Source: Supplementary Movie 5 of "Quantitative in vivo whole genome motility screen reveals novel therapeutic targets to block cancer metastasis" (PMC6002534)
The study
The authors grow human cancer cells in the chorioallantoic membrane (CAM) of living chick embryos kept without their shells. They use intravital imaging and shRNA knockdown to test which genes affect how the cells move. One gene they follow up is KIF3B, which encodes part of a kinesin motor.

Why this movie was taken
It looks at cells and collagen together at the edge of primary tumours, made by injecting HEp3 human epidermoid carcinoma cells between the CAM layers and imaged about 5 days later. Left panel, labelled scramble: control shRNA. Right panel, labelled Kif3bsh1: KIF3B knockdown. The panels are different tumours. Two-photon imaging shows the GFP-expressing cancer cells (apparently the cyan to pale green signal) and collagen fibres by label-free second harmonic generation (apparently the blue-violet signal); the movie's colour key is not stated. One frame every 10 min, clock from 0 to 90 min. Scale bar 100 µm. Whether frames are single planes or projections is not stated.

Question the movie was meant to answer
How do the cancer cells behave at the tumour edge, how is the collagen arranged there, and do the two conditions differ?

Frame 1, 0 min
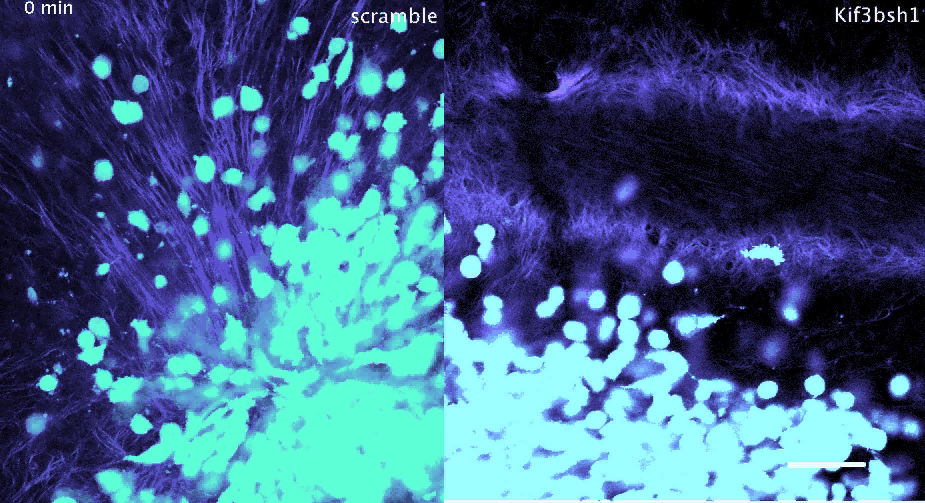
HEp3 carcinoma cells have built a tumour within the chick CAM, a vascularised connective tissue whose fibrillar collagen gives the second-harmonic signal. To leave a tumour, cells must loosen from neighbours, polarise, and generate traction on or squeeze through this matrix. In other systems, collagen aligned perpendicular to a tumour border can guide invasion, and pulling cells can themselves align it. KIF3B is part of kinesin-2, which carries cargo along microtubules; its loss might disturb the delivery of adhesion or polarity components. The movie tests whether knockdown changes escape and the matrix around it.

At this moment the control tumour already looks invasive: collagen bundles fan outward from its border, and many separate cells lie among them, some roughly 300 µm out. Several cells at the margin are elongated outward, though most detached ones are compact. The knockdown tumour presents a more crowded front of mostly rounded cells, with fewer outliers. Its nearby collagen forms two bands roughly parallel to the border, with fainter aligned fibres between them, possibly the wall of a vessel.

One frame cannot show whether detached cells are moving, or whether cells arranged the collagen or met it that way. These are also different tumours, so local anatomy could contribute to the contrast.

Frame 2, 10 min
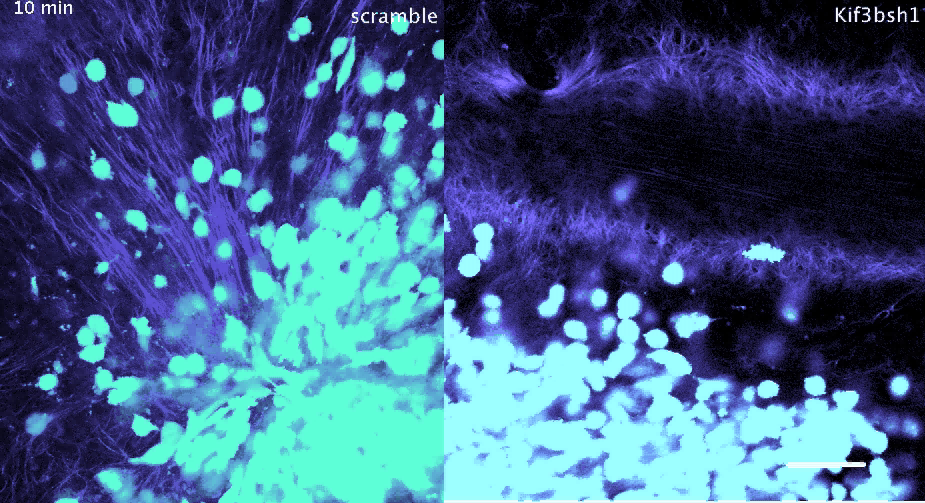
Over these ten minutes most cells in both tumours hold their places, so being detached does not by itself mean a cell is migrating quickly. In the control, the collagen fan keeps its outward orientation and most cells within it shift by less than a cell diameter. The clearest rearrangement is in the small group farthest out, where cells are respaced and a dim one appears. It may have moved in from another depth, but identities are uncertain across a 10 min gap.

The knockdown cells are not inert. The elongated cell in the collagen band nearest the tumour changes outline without advancing, and a margin cell's pointed extension thins and shortens. Such activity suggests that actin-based shape change persists, perhaps without adhesion stable enough to turn it into displacement, although one interval cannot establish that.

Fibre detail in and between the knockdown bands changes while nearby cells stay put, which fits a slight shift in imaging depth better than matrix remodelling.

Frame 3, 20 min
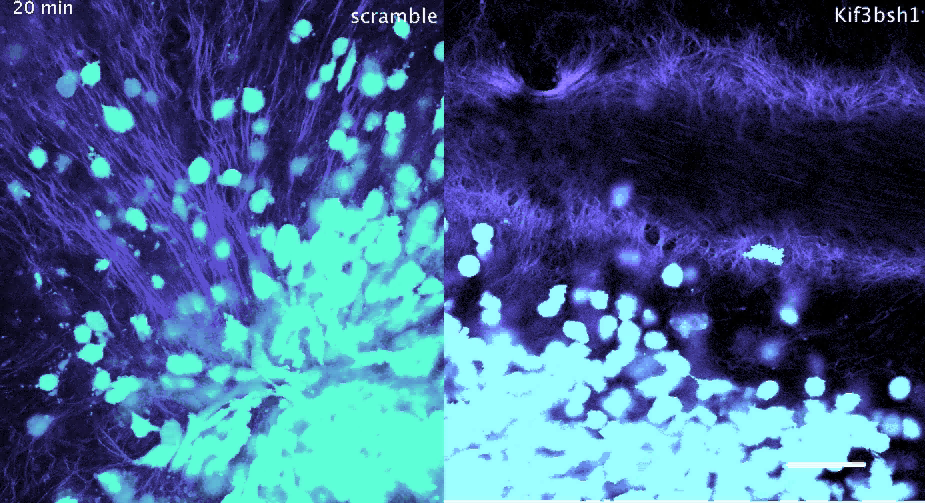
Most cells in both tumours still hold their ground. In the control, the collagen fan stays outward-pointing and most cells within it keep their places. A couple of the outlying cells shift by only several micrometres, too little to separate slow crawling from local tissue movement.

The knockdown side changes more, but probably not through migration. Several dim cells around the collagen band nearest the tumour brighten almost in place, and two dark gaps become clear in the band, the larger of which could already be seen at 0 min. That joint change fits a shift in imaging depth better than invasion or collagen digestion; the gaps may be small vessels or unlabelled host cells within the matrix.

The elongated margin cell behaves differently: it loses its pointed tip and dims while its neighbours hold or gain signal, and its interior breaks into sharp bright specks. Defocus alone should blur rather than speckle it, so it may be leaking or losing GFP as a damaged cell would, although leaving the imaged plane remains possible. Its earlier shrinking tip is therefore weak evidence for healthy actin-driven retraction. The elongated cell inside the band stays bright and alters its ragged outline without advancing, and remains the better hint of protrusive activity.

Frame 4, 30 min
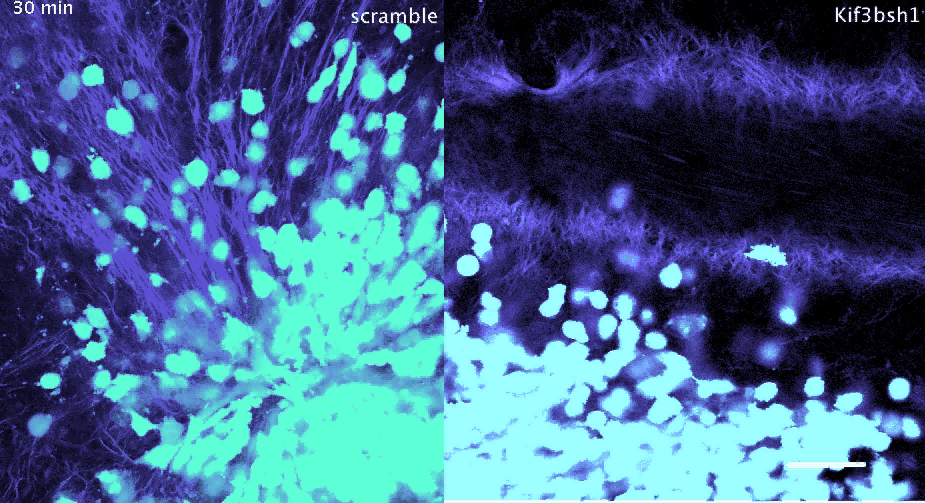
Neither tumour shows clear outward advance over this interval, so cells already separated from the mass still largely stay put within the matrix. In the control, a few outlying cells shift by only several micrometres, but the largest begins to put out a thin, faint outward point, perhaps the start of an actin protrusion. In the outward-pointing collagen, two neighbouring profiles now read as one elongated body roughly parallel to nearby fibres. A cell may have stretched along the collagen, or two cells may have come into contact or overlapped in depth. Neither reading establishes migration.

The knockdown's rounded outliers also hold position, and the ragged cell in the collagen band still changes outline slightly without advancing. The dark gaps beside it lose their crisp edges, while short straight fibres sharpen between the bands. Such quick, mixed changes support a drifting focal plane over lasting collagen digestion. In the control, strong collagen signal covers about twice as much of the outer fan as at 20 min, too fast for new fibrils, so drift probably affects both tumours, and thicker bundles there need not mean cells are pulling them together.

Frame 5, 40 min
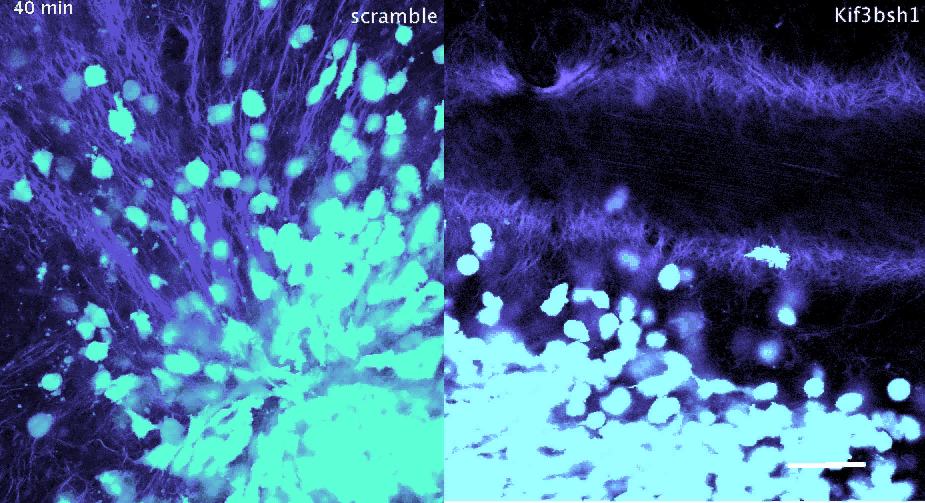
Individual control cells are changing shape within the matrix without the invasive front advancing. The clearest is a large outlying cell in the collagen fan. It has narrowed, and the short, faint projection on its outward side is now longer and brighter, while a small knob has appeared at the opposite end. Its axis roughly follows nearby fibres, as expected if actin protrusions are probing or gripping collagen, but its body has barely moved. Having extensions at both ends, it may not yet be polarised for travel. A cell deeper in the fan also becomes brighter and more pointed, but a change of depth could explain that.

In the knockdown, two neighbouring margin cells now read as one curved body, probably through contact, stretching or overlap, and the ragged cell in the collagen band tapers at one end without clear advance. So shape change is not confined to control. The dark gaps beside that band sharpen again; their coming and going strengthens the case for focal drift over collagen digestion.

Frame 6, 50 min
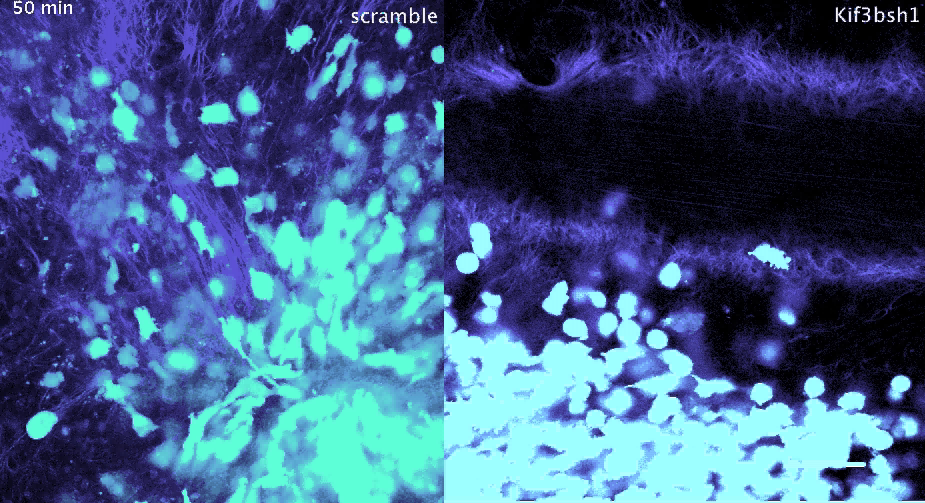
The control tumour is now probably being seen at a different depth, which shows that its invasion is three-dimensional. Much of the fan's fine fibre detail is lost within ten minutes while many cells fade together, others, including one far out, brighten almost in place, and a diffuse GFP patch about 70 µm across appears among the outliers; digestion or coordinated migration would hardly do this. At this level, a remaining collagen bundle still points outward, with several elongated cells lying roughly along it, which fits contact guidance though no advance is visible. The large outlying cell stays put but keeps stretching: with its outward projection it now spans about 65 µm, so the extension begun earlier is persisting through the focal change, as a sustained protrusion would.

In the knockdown, the curved margin body now has one dim half and one bright half, so it was more likely two touching or overlapping cells than a stretched one. The ragged cell in the collagen band becomes more compact, its tapered end shorter, again without clear advance. Its matrix keeps both bands, while the two gaps vanish and a ring-like gap sharpens elsewhere, consistent with a smaller depth change here.

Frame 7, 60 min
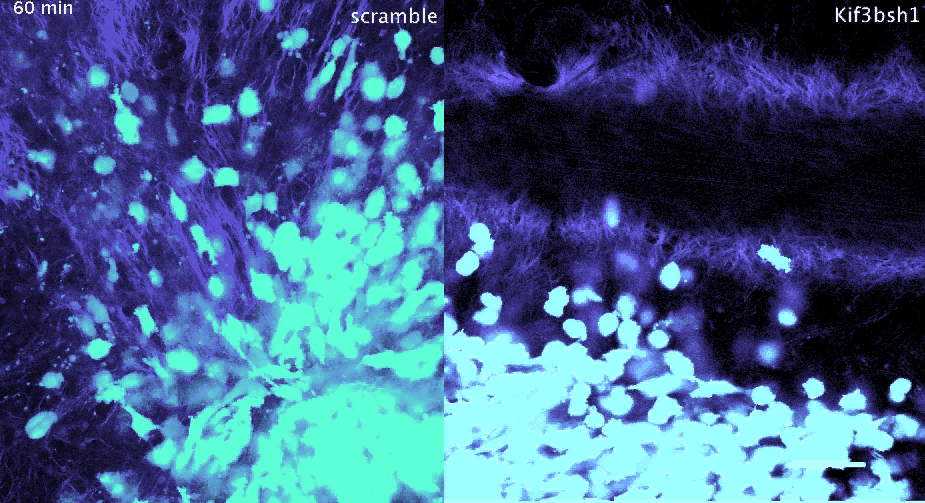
The control fan's fibres sharpen a little in part, again pointing outward among cells that have largely kept their places, although the outer fan stays faint. Detail returning within ten minutes fits a shift in imaging depth, not digestion and rebuilding of fibrils, and the diffuse patch fades with it. The large outlying cell goes on lengthening and now spans nearly 80 µm with its outward projection, so the protrusion looks sustained. The cell body has still not advanced outward, as expected if protrusion has not yet been converted into net traction.

In the knockdown, the ragged cell in the collagen band loses its tapered end, becomes blunt and turns further oblique to the band, shifting only about 5 µm. Its outline is changing without forming a lasting leading edge. A round cell near the band elongates and joins the neighbouring pair. A dim cell at the band's far edge brightens, turns and shifts about 14 µm back toward the tumour while nearby fibres stay in place. It has been drifting that way since the start, so this may be real crawling, although changing depth could account for part of the jump. The gaps seen earlier reappear while the ring-like gap is lost, again favouring focal drift. Neither front visibly advances, so rapid migration does not explain their contrast here.

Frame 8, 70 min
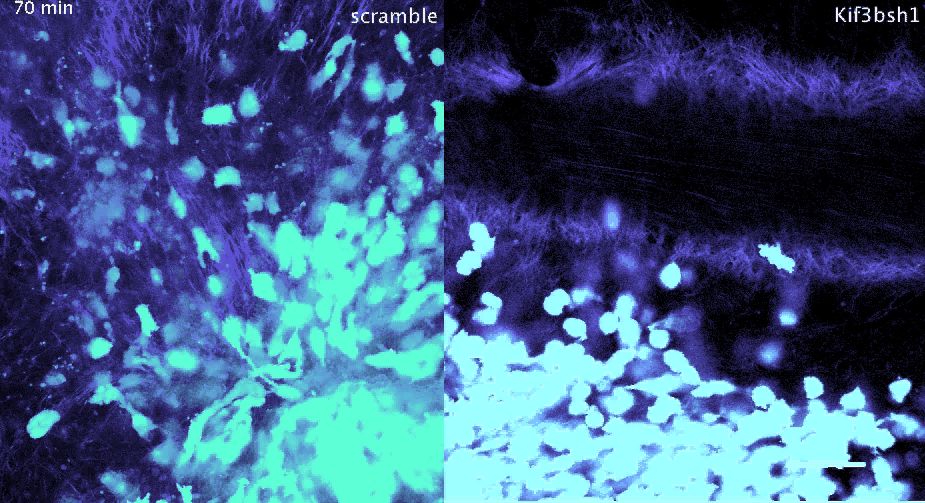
Single control cells keep remodelling their shape in the matrix while the tumour edge stays where it was. A cell lying along the collagen fan now has a clearly forked tumour-facing end, with two prongs where there was a ragged tail. Its outward end has slid about 15 µm toward the tumour since 40 min, while the spindle-shaped neighbour beside it has not. The fork may therefore be a leading end gripping or straddling fibres, not a split rear, although overlapping cells could mimic it. The large outlying cell tapers into its outward projection, which has now been seen at several times, so a lasting protrusion looks more likely. A thin dim neighbour also appears longer, roughly parallel to it.

Depth is shifting again: much of the fan and many cells fade together, and the diffuse patch first seen at 50 min returns, so it could be unresolved cells or debris in another layer.

In the knockdown, the ragged cell in the collagen band stretches slightly again after its blunt phase, still lying obliquely across the band and without leaving its place. Its shape changes therefore seem to fluctuate rather than build toward travel. Sharper straight fibres between the bands fit a small focal shift.

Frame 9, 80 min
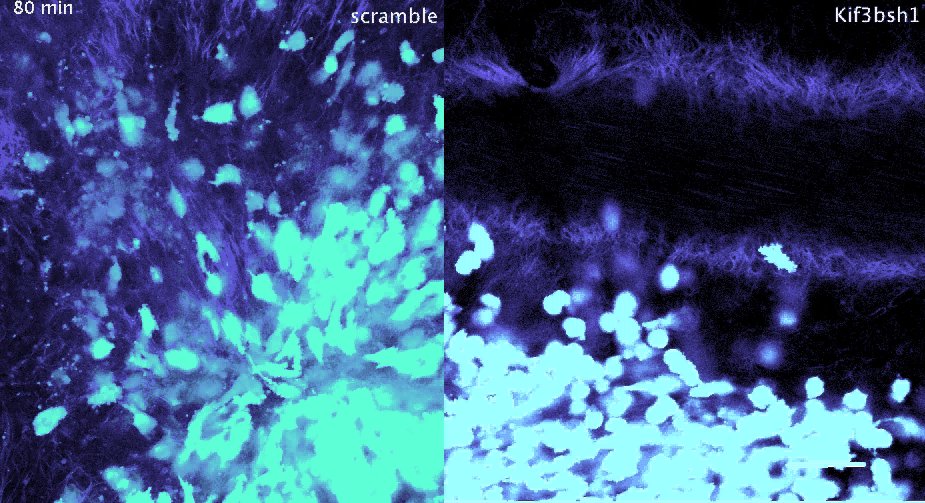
Control cells remain shape-active without a visible outward advance. The fan cell that had two tumour-facing prongs now encloses a dark slit, as though the prongs have met around it. The cell may be straddling or wrapping a collagen bundle, but two slender cells touching side by side would look similar. Nearer the tumour margin, the place of one large rounded cell is taken by smaller, dimmer profiles. It could be dividing, but a dim body already lay against its outward side, so changed depth is an equal possibility. The large outlying cell dims and its outward projection becomes hard to follow, while its thin neighbour brightens almost in place. This pairing fits another depth shift and leaves the projection's persistence undecided.

In the knockdown, one of two touching cells beside the collagen band loses a small point and becomes smooth without leaving its partner. This could be a protrusion withdrawing, although focus may contribute. Where the elongated margin cell faded, a slender bright body has strengthened at its tumourward edge, either surviving cytoplasm or another cell coming into view. The ragged cell farther along the band stays anchored and still irregular. Nearby dim cells fade or appear as the straight fibres between the bands weaken, again favouring focal drift over migration or matrix loss.

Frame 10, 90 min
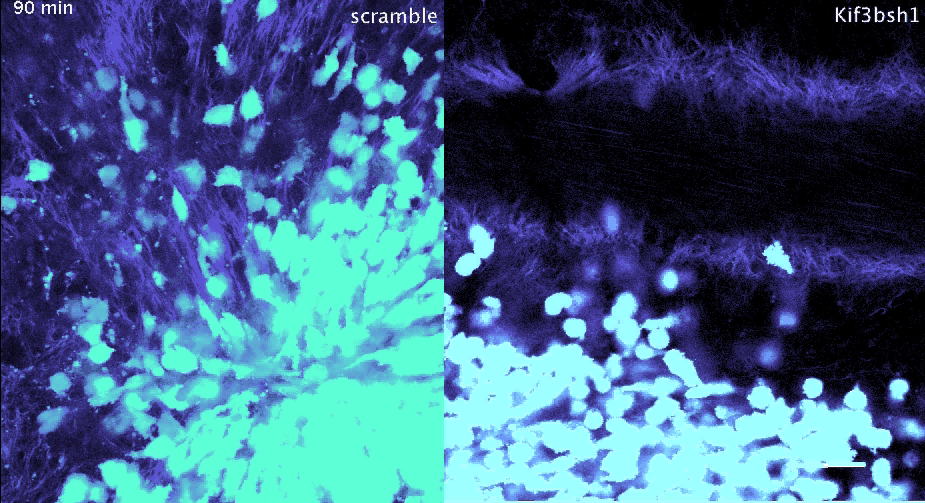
The control tumour's outward-pointing collagen partly returns while its surrounding cells largely keep their places, reaching roughly half its 40 min extent, so the fan probably persists and focal depth governs how much of it is seen. The diffuse patch vanishes and the margin brightens together, too fast for growth or invasion. The large outlying cell again shows its outward projection and now spans about 100 µm, making a persistent protrusion more likely, yet its body has slipped slightly toward the tumour, partly with its neighbours. Stretch without traction, or a matrix being drawn inward, would both fit. The slit-bearing fan cell now resolves into a thin strip beside a blurred rounded profile, so neighbouring cells at different depths fit better than wrapping. Two rounded bodies sit where one large rounded cell was, which keeps division possible.

In the knockdown, the ragged cell bunches at its outward end and tapers tumourward, without leaving the collagen band. Its rounded neighbours and both bands barely change.

Over 90 minutes, the tumours differ mainly in lasting organisation: dispersed, partly elongated cells among outward fibres versus a crowded, rounded front beside border-parallel collagen. Reduced escape after KIF3B loss is plausible, but these two tumours alone cannot exclude local anatomy or show who aligned the matrix.

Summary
HEp3 cells leaving a tumour must loosen from neighbours, polarise and convert protrusion into traction on the CAM collagen. From 0 min the control tumour has already shed many cells into collagen bundles that fan outward, while the knockdown tumour has a crowded, mostly rounded front facing two border-parallel collagen bands. Neither front visibly advances by 90 min.

Individual cells stay active. A large outlying control cell grows an outward projection from about 30 min, stretching from about 40 µm to about 100 µm by 90 min. Its body ends nearly 30 µm nearer the tumour, about half of that shared with its neighbours, so local tissue movement contributes. The knockdown is not inert either: the ragged cell in the nearer band turns from lying along it (0 min) to about 45° oblique (90 min), shifting by roughly 17 µm. A dim cell at that band's far edge drifts about 40 µm toward the tumour, and one margin cell fades from 20 min without recovering, perhaps losing GFP.

Abrupt fading and only partial return of control fibres and cells, notably from 50 min, mostly reflects changing depth rather than matrix loss, and limits cell tracking. Knockdown collagen signal also weakens, probably for the same reason.

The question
The movie answers partly. The 0 and 20 min frames show the contrast best: control cells are dispersed, some elongated, among collagen pointing away from the tumour, whereas knockdown cells stay mostly rounded and close to the mass, beside collagen running parallel to its border. The arrangement persists at 90 min. This fits reduced escape after KIF3B loss, but the dispersal happened before imaging. Sustained outward migration is seen in neither condition: trackable outlying control cells end between about 20 µm inward and 13 µm outward of where they began. A difference in speed is not shown. The study's companion movie of tumour fronts over 7 h shows a similar contrast, dispersed control cells against a compact knockdown edge, which makes chance anatomy less likely for the cells but does not show collagen. Here, one tumour per condition, shifting depth and a possible vessel beside the knockdown still leave local anatomy as an alternative. A commentary on this screen reports that KIF3B loss prevents collagen reorganisation at the tumour edge and names MT1-MMP and β-catenin as kinesin cargoes (PMC6551637); this movie begins after the collagen was arranged, so it cannot show who aligned it.

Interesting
1. The ragged knockdown cell keeps changing outline and orientation with little displacement (0, 50, 70, 90 min). Protrusion may be uncoupled from stable adhesion or polarity, or dense collagen may confine it. Confidence is low with one cell; image actin and adhesion markers in z-stacks, with KIF3B rescue.

2. The paired knockdown bands, with fine straight fibres between them and almost no cancer cells beyond the nearer one, may be a vessel wall acting as a barrier. Yet a dim cell at the nearer band's far edge moves steadily inward while the fibres stay put; it could be a cancer cell or a host cell. Confidence is moderate for a vessel, low for a barrier. Inject a fluorescent lectin or dextran, compare control tumours beside similar vessels, and identify the dim cell with a human-specific marker.

3. Small GFP-bright specks lie among dispersed control cells (0, 70, 90 min). They could be shed membrane, apoptotic fragments or thin processes crossing the focal plane. I am confident they exist, not what they are. Use z-stacks with membrane and caspase reporters, and count them in both conditions at matched depth.

